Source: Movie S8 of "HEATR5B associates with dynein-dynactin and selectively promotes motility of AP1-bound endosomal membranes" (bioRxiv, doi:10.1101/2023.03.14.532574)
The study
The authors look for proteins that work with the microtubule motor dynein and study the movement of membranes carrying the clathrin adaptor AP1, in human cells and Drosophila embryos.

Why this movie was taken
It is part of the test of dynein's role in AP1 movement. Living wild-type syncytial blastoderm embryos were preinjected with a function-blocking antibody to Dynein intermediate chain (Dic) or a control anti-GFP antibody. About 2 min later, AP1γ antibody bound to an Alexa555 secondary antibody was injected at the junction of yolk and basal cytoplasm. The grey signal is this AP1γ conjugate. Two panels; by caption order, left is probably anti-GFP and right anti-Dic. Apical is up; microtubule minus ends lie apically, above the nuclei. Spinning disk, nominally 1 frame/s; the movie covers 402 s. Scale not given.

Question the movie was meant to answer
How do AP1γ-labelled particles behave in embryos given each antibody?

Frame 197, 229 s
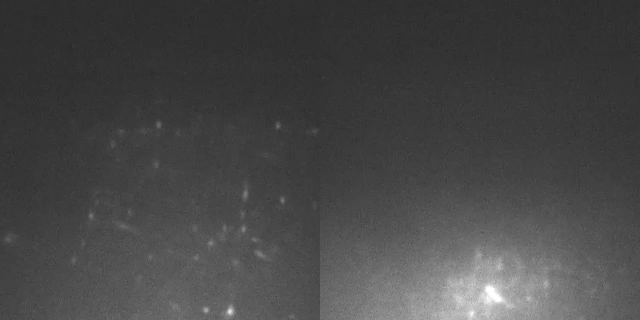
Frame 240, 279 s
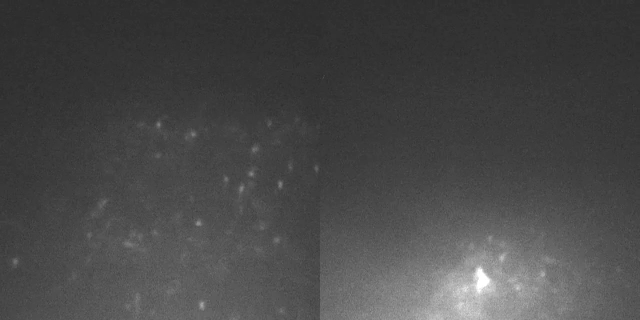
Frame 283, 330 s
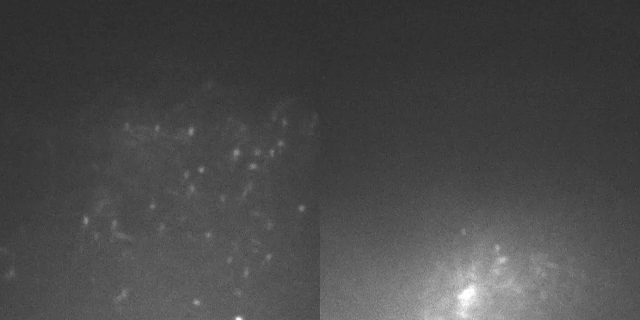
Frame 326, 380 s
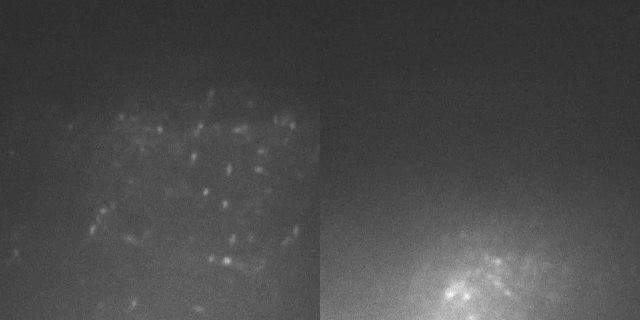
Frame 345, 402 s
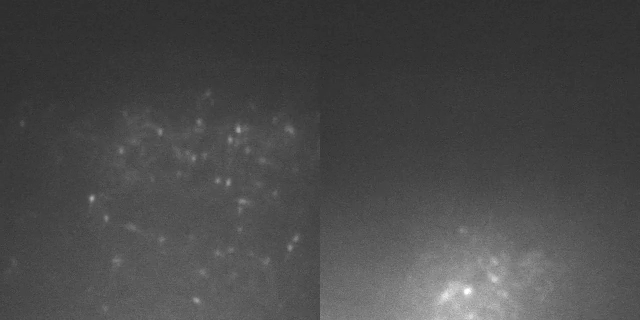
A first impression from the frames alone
Column particles gather repeatedly at one mid-depth hub, merging into clusters and separating. At 286 s about four puncta crowd one part of the column; by 298-310 s there are fewer, elongated spots. The same place stays occupied through 321-344 s, holds a small ring or arc of about three puncta at 355 s, condenses to one bright spot with a tail at 367 s, and is two separate puncta by 379 s. Repeated gathering could mean a microtubule crossing, a local tether, or fusion and fission of AP1 membranes. Overlap in depth could mimic merging.

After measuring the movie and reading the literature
One lingering AP1 spot briefly met by others
In one control fly embryo a single AP1-labelled spot lingers part-way up the cytoplasm while several others come close and leave, which is ordinary two-way traffic along a busy route rather than a proven gathering hub or membrane fusion.

First, what came out against a hub. Across all 20 long-lived AP1 puncta in this embryo there were 33 close encounters, and random displacement predicts 35. The chosen site is the busiest of the 20. After correction for that choice it is unusual if particles are scattered sideways (p=0.0125) but not convincingly so if each keeps its own column (p=0.06). Other depths of the same column are as busy. Whether spots overlap only in depth, or fuse, cannot be tested in a single-plane, one-colour film.

What is seen is real and simple. In the control (anti-GFP) embryo one bright punctum climbs, stops about half-way up by frame 240 and remains to the end. About five or six others, by my reading of the montage, come close from above or below and leave; the tracker counts ten segments, some of them fragments or passes. The crowd at 286 s, the arc at 355 s and the bright spot near 367 s are stages of these visits. Saturation, drift and splices do not explain it.

Two apparent mergers could be fitted. In both, the joint spot was brighter than the resident, about 70-80% of the two added, and then two spots reappeared. The resident's own signal returned to its earlier level after the first. It did rise by a quarter around the visits at f286-313, which could mean uptake, but other tracks vary as much and it ended dimmer. Fusion is neither shown nor fully excluded.

I first favoured a Golgi body as the resident, because in the authors' two-colour movie the most visited punctum lay beside Golgin-245 in 97% of frames. A stricter colour test cut that to 8%, visits never tracked Golgin contact, and the one-pixel separation suggests colour cross-talk. The Golgi idea now rests on the authors' own example in Fig. 7A, and I give it 25%.

The best account is ordinary two-way traffic past a paused particle on a busy route (60%). Repeated visits also occur in the S6 control, S10 and S7 movies; in S7 they are about four-fold or more commoner once microtubule transport resumes. The same count also scores in dynein-blocked and Heatr5-mutant cytoplasm, so it is not a signature of dynein-driven gathering.

The paper already reports pausing, reversal and AP1-Golgi contact with departure, and recycling endosomes leaving and rejoining Golgi stacks in Drosophila are published. Only the description of this single episode, one site in one embryo, is unreported.

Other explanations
(1) The resident is a Golgi mini-stack or Golgi-associated endosome where AP1 carriers dock (~25%). For: the authors show AP1 puncta approaching, touching and leaving Golgin-245 bodies (Fig. 7A; S11). Against, from my own test: the S10 association fails a stricter criterion. With green peaks >1.3x the AP1 signal, the most visited punctum is Golgin-positive in 97% of frames and the mean is 55%; with >2x these fall to 8% and 22%. Median separation is 1 px, so colour cross-talk is likely. 18 of 41 unvisited puncta also reach >=90% at the lax setting; visits do not correlate with Golgin (rho 0.003); crowded bright AP1 is not Golgin-enriched (6% vs 8%).
(2) Local tether or microtubule crossing without Golgi (~8%). For: corrected p=0.0125 laterally. Against: p=0.06 in depth; close pairs hardly move together (r=0.16 below 8 px, 0.03 at 8-12 px), although S6 control gives 0.38.
(3) Fusion, fission or kiss-and-run exchange (~5%). For: flux rise 1020 to 1286 around the visits of f286-313. Against: both fitted mergers separate within about 10 frames, and resident flux ends lower (908).
(4) Cross-linking by the bivalent conjugate (~2%). For: large clusters in S7 after UV. Against: partners separate here.

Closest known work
Nearest: the source preprint (opened) and journal version PMC10690479 (opened, passages). Same: AP1 puncta in living blastoderm embryos pause, reverse, and touch and leave Golgi bodies. Differs: no count of repeated visits to one site. Left as new: only the description of this one multi-visit episode.
PMC7202783 (opened, passages), summarising Fujii et al. 2020 (not opened): recycling endosomes in Drosophila separate from and re-associate with Golgi stacks and each other. Differs: super-resolution imaging of Golgi and recycling endosomes; no AP1 label or dynein test in the passages read.
PMC11567898 (opened, passages): AP-1-bearing ARF1 compartments contact recycling endosomes in a kiss-and-run-like way. Differs: mammalian cells; exchange only speculated.
PMC12937800 and PMC10662051 (abstract openings only, a check, not opened): pauses and reversals are general in motor-driven cargo.

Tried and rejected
Golgi identity by analogy with S10: first looked strong (97% and 55%), then failed the stricter colour criterion (8% and 22%), so it was demoted from best explanation. Global occupancy and pair maps: site not exceptional; the first pair null counted overlaps the detector cannot resolve and was redone with 5 px merging. Box-summed flux over mergers was too noisy and lost particles leaving the box; replaced by Gaussian fits and non-contact aperture flux. The fixed-width fit cannot test additivity strictly. Crowding against Golgin in S10 was negative for bright groups; at lower thresholds crowded puncta were more often near Golgin, but so was the shifted null (31% vs 10% against 22% vs 4% for isolated puncta). Correlated movement gave no clear tether here. Lengths are in pixels because no scale is given.

